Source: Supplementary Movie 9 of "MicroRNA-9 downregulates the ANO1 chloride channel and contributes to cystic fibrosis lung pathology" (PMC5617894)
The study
The authors ask whether microRNA-9 acts on ANO1, a calcium-activated chloride channel of airway cells. They test an oligonucleotide, ANO1 TSB (target site blocker), designed to stop miR-9 binding to ANO1 mRNA, in human airway cells and in cystic fibrosis (CF) mice.

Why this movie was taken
It is part of the test of mucus transport in the trachea. The mouse is an 8-week-old male CF model (homozygous F508del-CFTR) given ANO1 TSB intranasally (10 mg/kg, once a week for 2 weeks) and killed 7 days after the last dose. The trachea is filmed in situ, in the opened body, as a single colour view. Phenol red is the visible tracer; there is no fluorescent marker. The movie description says a bolus was placed in front of the caudal part of the trachea; the methods say about 3 µl was applied at the laryngeal opening, so the application site is unsure. A separate movie shows a TSB-control mouse. Frame interval, scale and which end is caudal are not given; many frames are repeats.

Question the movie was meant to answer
Does the dye move along the trachea of a treated CF mouse, and if so in which direction and how fast?

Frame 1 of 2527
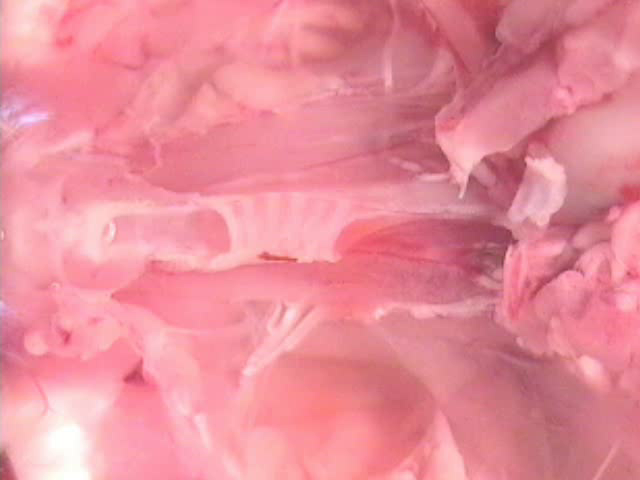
The system is the airway surface of a mouse trachea, a tube held open by cartilage rings and lined by ciliated and secretory cells. Normally these cells secrete chloride, water follows, and the thin liquid layer lets cilia beat and carry mucus toward the larynx. In this F508del mouse, CFTR misfolds and little reaches the apical membrane, so that secretion is impaired. ANO1, opened by calcium, offers another chloride route. The target site blocker is meant to stop miR-9 repressing ANO1 mRNA, so that more channel is made. Phenol red will test only the last step, transport along the lumen; it cannot show ANO1, chloride flux or cilia.

At this moment the trachea lies exposed among neck muscles and other soft tissue, its rings showing as pale and darker bands across the middle segment. The wall there looks pale and I see no clear dye bolus inside, so this is probably close to a baseline. The redder tissue at one end of the ringed segment could be muscle, blood or some dye, and the small dark streak on the tracheal edge is probably clotted blood. The animal is dead, so breathing and blood flow should not drive movement, though gravity, spreading or capillary flow still could. One frame cannot tell whether cilia are working.

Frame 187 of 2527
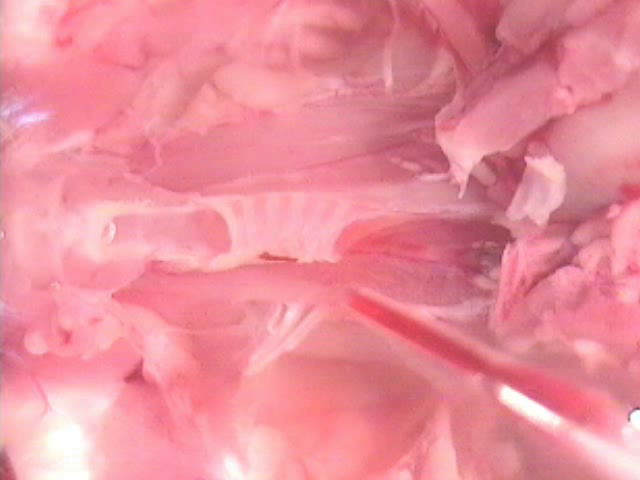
The airway is still at rest: the tracheal wall stays pale between its cartilage rings, and neither the rings nor the dark streak on the edge shifts. With breathing and heartbeat stopped, this stable baseline means that later dye movement along the rings would not simply reflect the tissue itself moving.

The only new event is that a dye-filled pipette has arrived, its tip beside the trachea near the redder end of the ringed segment. I see no dye released onto or into the airway, so cilia and surface liquid have not yet been tested. The redder tissue looked the same before the pipette came, so it is more likely muscle or blood than this bolus, though earlier dye cannot be excluded.

If the dye is released here, it would probably start at this end of the ringed segment. The tip may still move, and its position does not settle which end is caudal. The first spread could also come from the push of the liquid or from capillary wetting, so sustained directional movement afterwards will be more informative about clearance.

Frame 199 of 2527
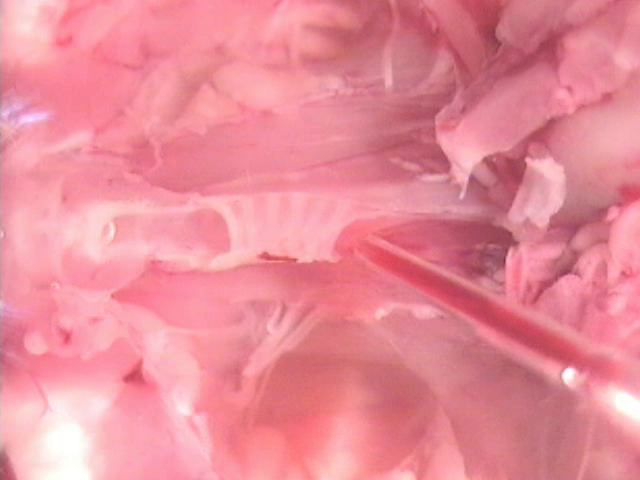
The airway epithelium has still not been challenged with tracer: the tracheal wall stays pale between its rings, and no dye front appears along it. What changes is the delivery site. The pipette tip moves from beside the trachea onto the redder area at the curved edge where the visible rings end, while dye still fills the pipette. This strengthens the earlier guess that transport will be tested from this end, although the view does not show whether the curved edge is a cut opening into the lumen or overlying muscle.

That distinction matters because cilia can carry only dye that reaches the luminal surface; dye left outside would spread by wetting. The redness around the tip was there before contact, so it is not evidence of release. The rings and the dark streak hold their positions as the tip arrives, so the pipette has not visibly dragged the trachea. Clearance remains untested.

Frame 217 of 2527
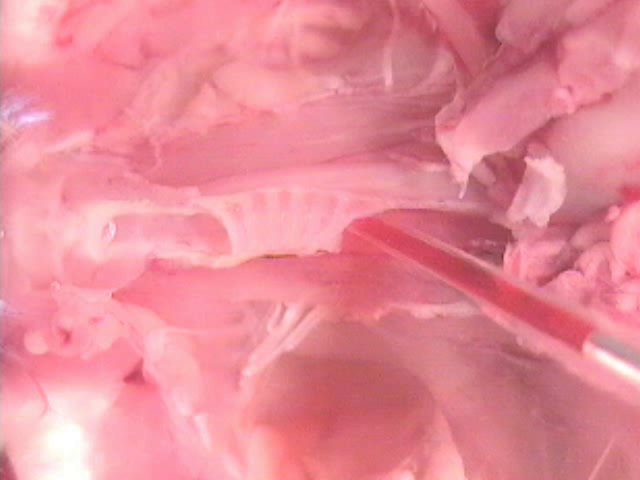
The trachea is now being deformed by the pipette, while its epithelium shows no sign yet of carrying dye. After some small repositioning, the tip presses into the curved edge at the end of the ringed segment. Between frames 211 and 214 the wall then shifts quickly: its upper border bulges slightly and the dark streak narrows to a thin line, as if the tube had rolled. A sudden change timed to the push fits passive bending of a compliant airway wall between its stiff cartilage rings, not ciliary transport.

The dark red wedge beside the tip is more distinct. It could be a little released dye, or the same red tissue reshaped and shaded by the push. The dye column in the pipette has not clearly shortened, and no front crosses the pale rings, so delivery into the lumen is unproven. The airway no longer holds still as in earlier notes, so any dye movement must be judged relative to the rings, ideally after the pipette withdraws.

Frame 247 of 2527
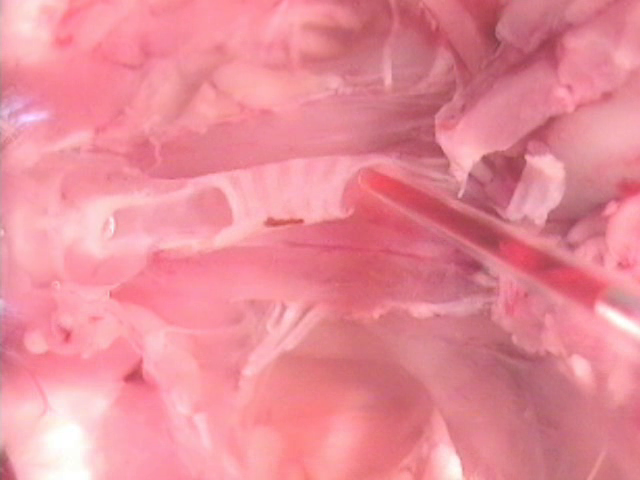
The trachea is still being handled rather than clearing dye. It holds nearly still under the tip at first, then lifts slightly, and between frames 242 and 247 its pipette end swings sideways while the far end stays anchored. The ringed segment moves as one piece, as expected for a tube stiffened by cartilage but held by flexible connective tissue. The dark streak comes broadly back into view, supporting the earlier reading that the wall had rolled passively and could roll back.

The swing exposes more of the neighbouring muscle, including a thin dark line that is probably a small vessel. The red area beside the tip now blends into this muscle, so the wedge noted earlier was probably mostly tissue, though a small amount of dye cannot be ruled out. Patches along the pipette look paler, but the dye column has not clearly shortened and the rings remain pale. Delivery to the lumen, and therefore ciliary transport, is still unproven.

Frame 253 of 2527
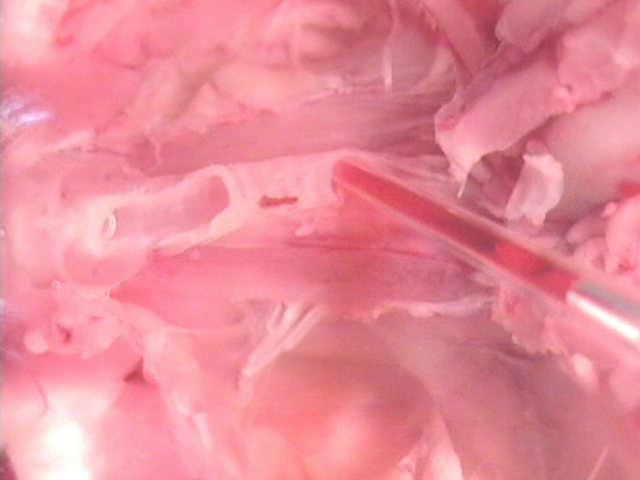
The trachea is being pushed lengthwise and rolled by the pipette, and its epithelium still shows no dye transport. The tip advances against the curved end between frames 247 and 249, then almost stops. In the same brief step the ringed segment shortens slightly and the dark streak swings from the lower edge up onto the facing wall. The rim of the pale hollow beyond the far rings tilts too, so the force travels along the tube. This fits passive behaviour: cartilage resists collapse while the softer tissue between the rings lets the tube compress and twist. The small pale tag now visible below is probably connective tissue exposed by the roll.

The curved edge now fits closely around the tip, making an opening into the lumen more plausible, though not certain. The dye column keeps about the same length, and no dye appears in the pale hollow, which may be an opened part of the airway. Clearance remains untested.

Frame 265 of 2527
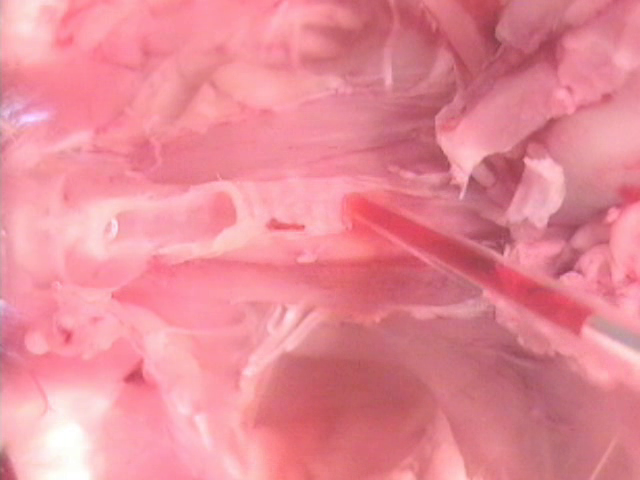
The trachea is swinging back toward a straighter line as the pipette end is lowered, and its epithelium has still not visibly carried dye. Most of the swing is over by frame 259, when the whole ringed segment is also drawn slightly along its axis toward the pipette; by 265 it has slipped partly back. The rings, dark streak and pale tag follow the tip while the far end of the hollow barely moves, fitting an elastic tube tethered at that end and pulled passively.

The edge at the tip now looks like a straight pale rim with a thin red line beside the pipette, which strengthens the case for a cut airway opening. That line, and the orange-red tissue just below, could be a trace of leaked dye, but the pipette's dye column has not shortened, so dye seen through the rim or tinted light is at least as likely. The redder recess where the rings meet the hollow is probably shade. No front crosses the rings.

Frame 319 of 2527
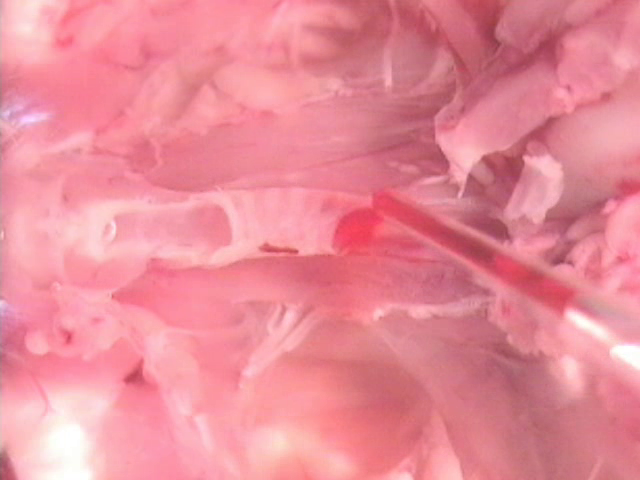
The airway has probably now received its tracer, so clearance can begin to be tested. Until about frame 316 the tip stays at the curved edge and rocks the ringed segment lengthwise by roughly half a ring spacing, while a darker patch of phenol red builds up at the tip just inside the rim and the pipette's dye column starts to shorten. By 319 the pipette has lifted away, leaving a compact pool against that edge, more saturated than the red tissue seen there before contact.

The pool's rounded margin follows the rim, with paler tint trailing away from the rings. This strengthens the idea of a cut opening with dye in its mouth, and some may already have been pushed a short way inside, although dye on the outer tissue is not excluded. The ringed segment may thus be an intact tube between two openings, with the pale hollow as a possible exit.

The trachea also springs back: the streak returns to the lower edge and the pale tag disappears, fitting elastic recoil. Most of the rings and the hollow remain pale, so the pool marks a starting position, placed by the pipette rather than by cilia.

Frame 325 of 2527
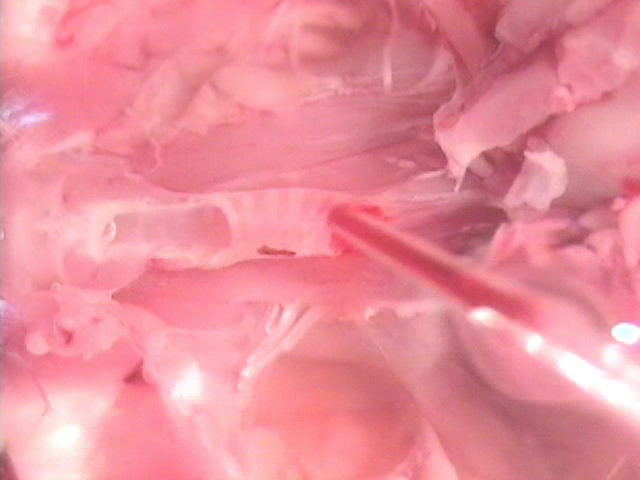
The tracer is still being placed, so the epithelium has not yet had an undisturbed chance to clear it. Within these six frames the pipette tip moves from beside the phenol red pool to lie over the curved edge of the ringed segment, and the rounded pool becomes hard to see. Saturated red remains just below the tip and in a small patch behind it, on the side away from the rings, so the pipette probably covers much of the pool. Some dye may have entered the lumen or been drawn back, but the changed tilt makes the pipette's dye column a poor guide.

The rings and dark streak barely move, so the tip probably rests lightly or hovers rather than pressing as before. Curved, lens-like outlines now surround the pipette shaft, probably a meniscus, which suggests that liquid covers the preparation. If so, dye leaving the tip could drift above the tissue without touching cilia.

The abrupt change fits handling rather than ciliary transport, and no front crosses the pale rings or reaches the hollow. The pool's outline is not yet a reliable starting line; that must wait until the pipette withdraws.

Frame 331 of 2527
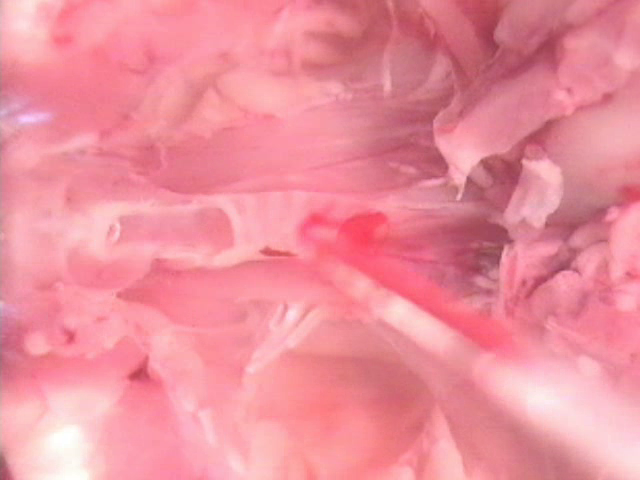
The airway now has tracer at the rim of the ringed segment, but the pipette put it there and cilia need not have moved it. As the pipette shifts and lifts, the rounded phenol red pool reappears just behind the curved edge, so it was hidden rather than drawn into the airway. A smaller, curved red patch, joined to the pool by a paler band, now overlaps the rings nearest the rim, about one and a half ring spacings toward the hollow.

That patch could be dye inside the lumen seen through the thin wall, dye smeared outside, or dye leaving the raised tip into liquid above the rings. Its sudden appearance beside the moving tip favours release or injection over ciliary transport. The dark streak keeps its place, so the trachea was barely dragged. The remaining rings and hollow stay pale. The dye's brighter tone accompanies a change in the pipette's angle and lighting, so it does not report surface pH.

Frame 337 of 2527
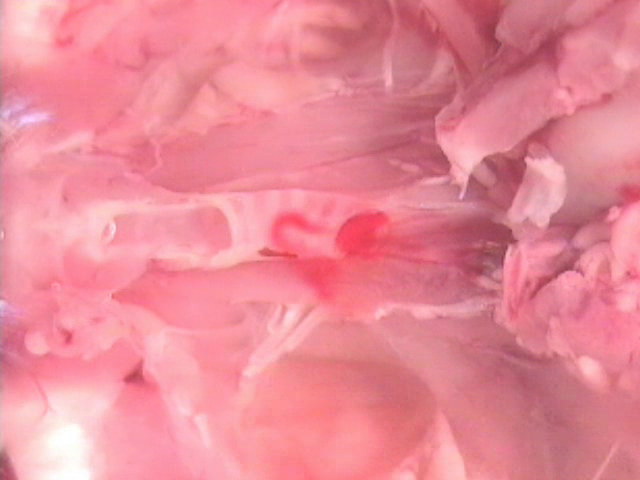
The pipette has just gone, leaving two bodies of tracer with different meanings: a pool at the curved edge, probably in a cut opening, and a hooked streak over the ringed segment. The hook's leading end already lies more than halfway from the pool to the pale hollow, having moved over a ring spacing in about six frames while the dark streak on the wall hardly shifts.

So fast a jump, timed to the tip's withdrawal, fits a push from the pipette rather than ciliary flow. A red wedge in line with the streak lies over the neighbouring muscle, across the trachea's edge. Dye that ignores the border between airway and muscle is more likely suspended in liquid above both than carried on the epithelium, although a little smeared on the outer wall cannot be excluded.

The rounded pool persists at the curved edge and is the better starting point for a test of clearance. Dye from it that moves through the lumen should redden the rings one after another, starting at the rim and staying within the tracheal outline.

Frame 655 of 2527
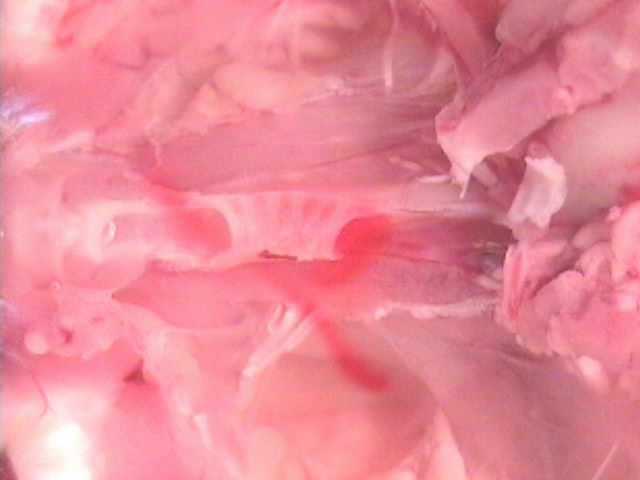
The airway starts to carry tracer along its length, and this must be separated from dye drifting in the liquid above it. Within the ringed segment, the rings nearest the curved rim are tinted soon after the pipette leaves; those farther in then redden in turn, so that by frame 655 the tint reaches about the middle of the segment while the rings beside the hollow stay nearly pale. The change is strongest in the translucent gaps and stops at the trachea's upper border, where the muscle keeps its tone. This fits dye inside the lumen seen through the wall. Cilia could drive it, but so could residual push, slow drainage or sinking of denser dye along the tube.

The hooked thread is a different event. By about frame 390 it has left the rings and lies across the hollow and both flanking muscles; it slows sharply, then one arm drifts over the muscle and the other sweeps back onto the rounded organ alongside. Crossing unciliated tissue, it must float. It remains narrow, so diffusion alone is slow here.

The pool keeps its edge at the rim and bleeds over the muscle below. The tint in the hollow is still overlaid by the thread, so no exit is shown.

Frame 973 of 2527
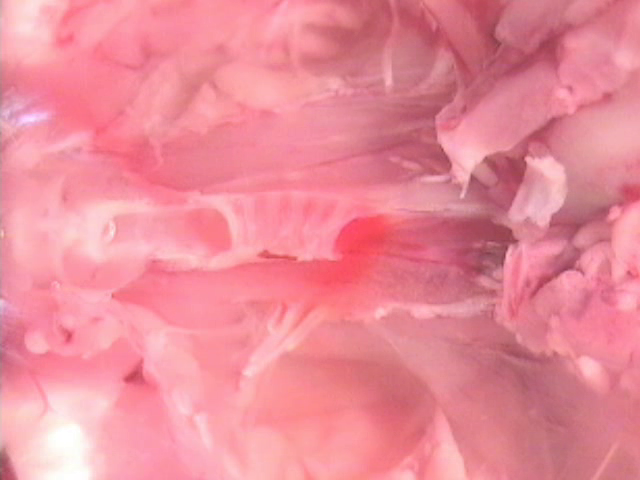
Tracer continues through the ringed segment and has almost crossed it by frame 973. The gaps between rings redden one after another toward the hollow, about one ring spacing per 225 frames, while those nearest the curved rim have stopped changing. The tint still respects the trachea's upper border, and neighbouring muscle keeps its tone there, so this is best read as dye advancing inside the tube. The wall hides its depth, and no cilia are resolved.

The floating thread offers a useful comparison. It sweeps across the rounded organ and leaves the view between frames 814 and 867, having widened only slightly as it drifted, so molecular diffusion alone seems too slow for the luminal advance. Ciliary flow, slow drainage and sinking of a denser solution along the floor remain possible. The other arm drifts over the muscle beside the hollow and fades, carried by currents that need no cilia.

The hollow loses most of its tint as that arm moves off, so that part floated above; only its edge against the last ring keeps a trace. The reservoir pales slightly and stays sharp at the rim, probably sheltered by the cut opening.

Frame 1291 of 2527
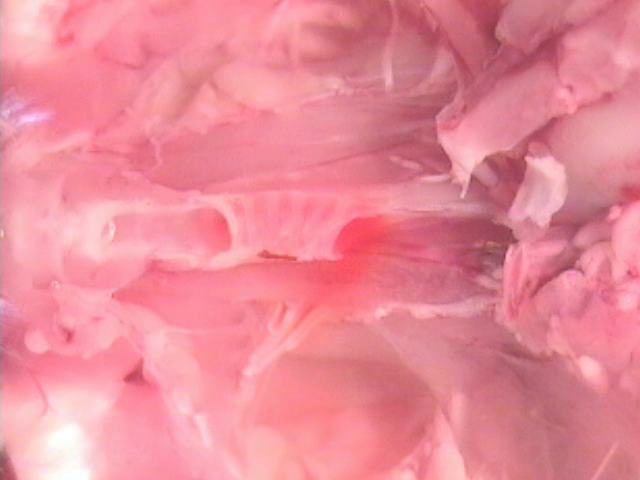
Dye is probably beginning to emerge from the ringed segment at its far opening. The rings are now tinted along nearly the whole segment and change little more, as if the lumen behind them is filled to a steady level. The next places to redden are the thick pale last ring and the hollow's edge just beyond it, the order expected if the advancing dye reaches the end of the tube. The recess looked slightly redder even before delivery, but a fixed shade cannot explain this gain, which follows the advance along the rings. Arrival here comes roughly 650 to 900 frames after the pipette left.

A fainter, separate tint left in the hollow slides toward its far end and fades. It probably belongs to the floating arm, or to loose dye washed along by the same current, because it moves away as the edge at the last ring grows redder.

The reservoir keeps its sharp edge at the curved rim and pales only slightly, so the amount entering the tube is small or slowly released. Cilia could carry it, but passive flow through the submerged tube would give the same sequence.

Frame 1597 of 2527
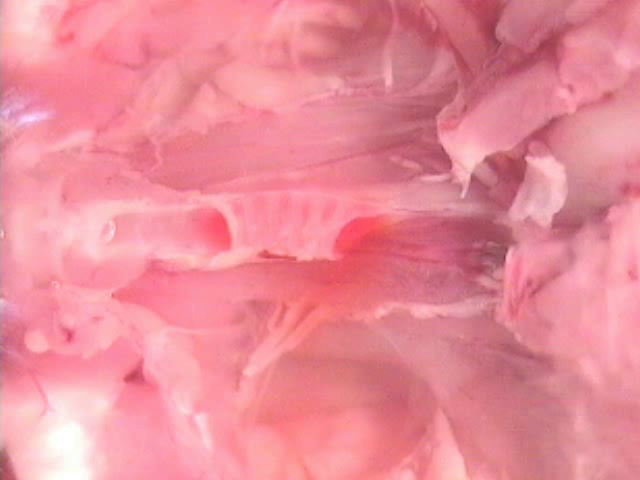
Dye emerges more clearly from the ringed segment into the hollow, which supports transport along this airway. The hollow's ring-side end reddens progressively, strongest against the last ring and fading away from it, and its red margin advances by about half a ring spacing from roughly frame 1400. This continues the advance that reached the last ring earlier, so supply through the lumen is more likely than shade or dye left from the floating thread.

The ringed segment keeps a steady tint, as expected if dye passes through a tube that is already filled. The reservoir at the curved rim pales slightly, while the stain on the muscle below changes little overall, fitting slow loss from the opening.

Coordinated cilia are a plausible motor, and the direction would be toward the larynx if the curved rim is caudal. Cilia in other submerged mouse tracheas do carry particles cranially (PMC2654158). Passive flow remains possible: a pale streak, perhaps floating debris, crosses the muscle toward the rim and fades there, so the liquid outside is moving too. ANO1's contribution cannot be judged from this mouse alone.

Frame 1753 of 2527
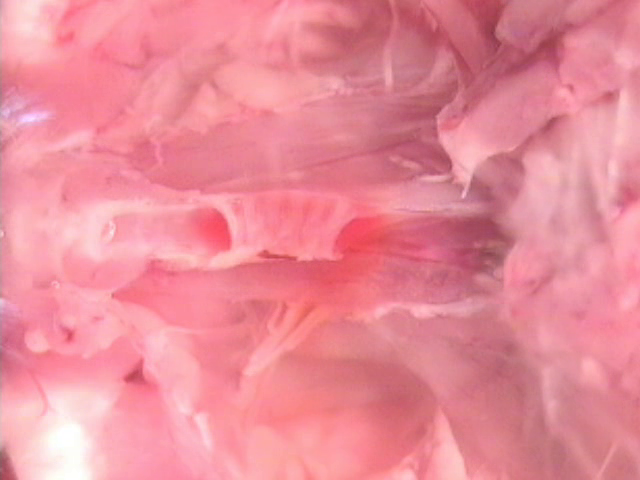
The ringed segment keeps delivering dye, and the red region in the hollow is still growing. It remains strongest against the last ring, while its margin creeps a little farther from the ring, so supply slightly exceeds loss rather than merely balancing it. Poorly exchanged dye lingering in the recess would not explain a gain.

The rings and the reservoir at the curved rim also look redder in this interval, but nearby muscle dims at the same time. Shade from material drifting above therefore explains this better than a new pulse of dye, and the reservoir's true loss cannot be judged here.

That material appears outside the airway: a translucent, streaky veil gradually covers the tissue beyond the rim and hides the pale flap there. It is probably drifting debris, mucus or cloudy liquid. It approaches from the reservoir side, so bulk flow in the same direction as the dye path remains a rival to cilia.

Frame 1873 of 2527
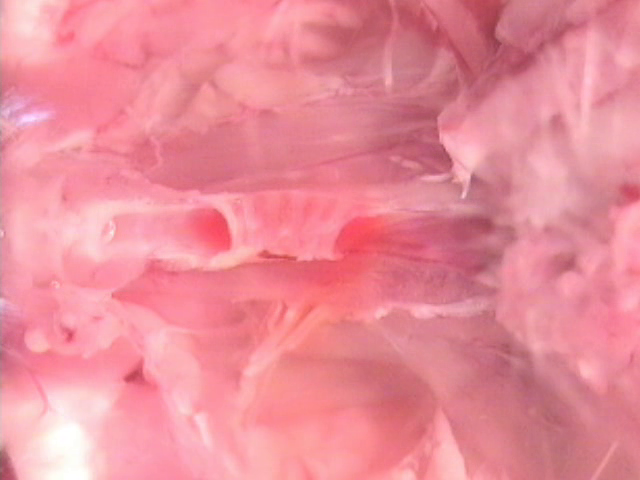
The ringed segment goes on passing dye into the hollow, where the red region deepens and its margin moves a little farther from the last ring. The gain is slow but steady, fitting continued supply through a filled tube; dye simply trapped in the recess should not spread and deepen together. The apparent redness of the rings persists while muscle beside them is still dimmed, so it probably remains shade from the drifting material rather than a thicker column of dye. Once that shade eases at the rim, the reservoir looks no redder than before the veil came.

The liquid beyond the rim is still moving. The cloudy veil thickens over the pale flap, but its near edge advances, retreats by about frame 1813 and advances again, like loose mucus or debris swaying in suspension. The outside flow is thus partly back and forth, which makes it a weaker rival to cilia as a one-way pump, though slow drainage through the tube remains possible.

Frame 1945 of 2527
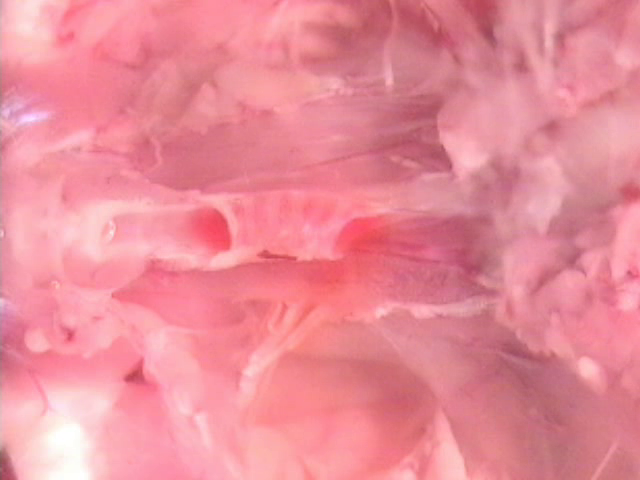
The ringed segment gives no sign of a sudden change in transport, but dye keeps accumulating in the hollow. The red region against the last ring deepens a little and its margin creeps onward at about the same slow pace, while the reservoir at the curved rim becomes slightly less saturated. Gain at one opening and loss at the other fit net movement through the lumen, although part of the reservoir's loss probably leaks into the outside liquid.

The drifting shade passes along the rings toward the hollow, so a redder look in the rings beside the hollow is not good evidence of a second pulse of dye.

Outside, the veil is shifting: it clears from the lobed tissue below the rim but now hides the thin tag on the neighbouring tissue. A pale patch beyond the rim regains a definite outline where the flap lay before, so it is most likely the same anchored flap showing through thinner haze. The veil's movement reports currents outside the airway, not ciliary beating inside.

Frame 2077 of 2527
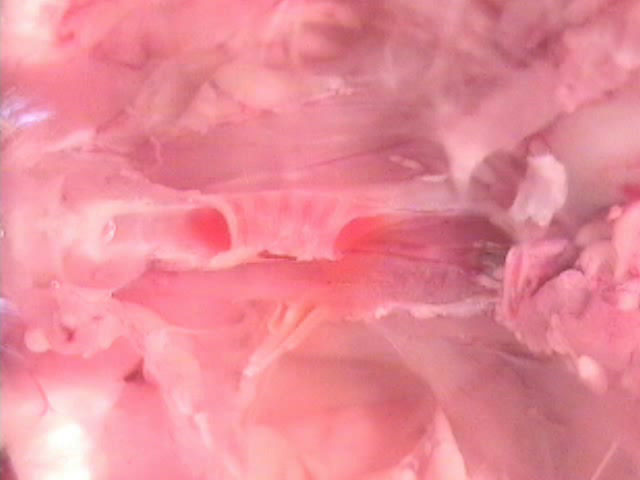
Dye in the hollow increases clearly, so the ringed segment is still delivering it. The red region against the last ring deepens and its margin moves about a quarter of a ring spacing farther into the hollow, while the reservoir at the curved rim changes little. Drifting shade passes over this end of the airway and may exaggerate the step, but the margin's advance keeps the pace of earlier intervals. Trapped dye alone would not keep spreading forward; ciliary flow or slow passive flow through the lumen would.

The liquid outside is changing too. The cloudy veil thins beyond the rim, uncovering the lobed tissue by frame 1989 and then, after some wavering, the flap and a dark recess beside it by frame 2055. Meanwhile haze blurs the strands and fine vessel beyond the flanking muscle, so some suspended material probably shifts across the tracheal axis, a poor match for flow through the tube. The flap sharpens in place, as expected of anchored tissue.

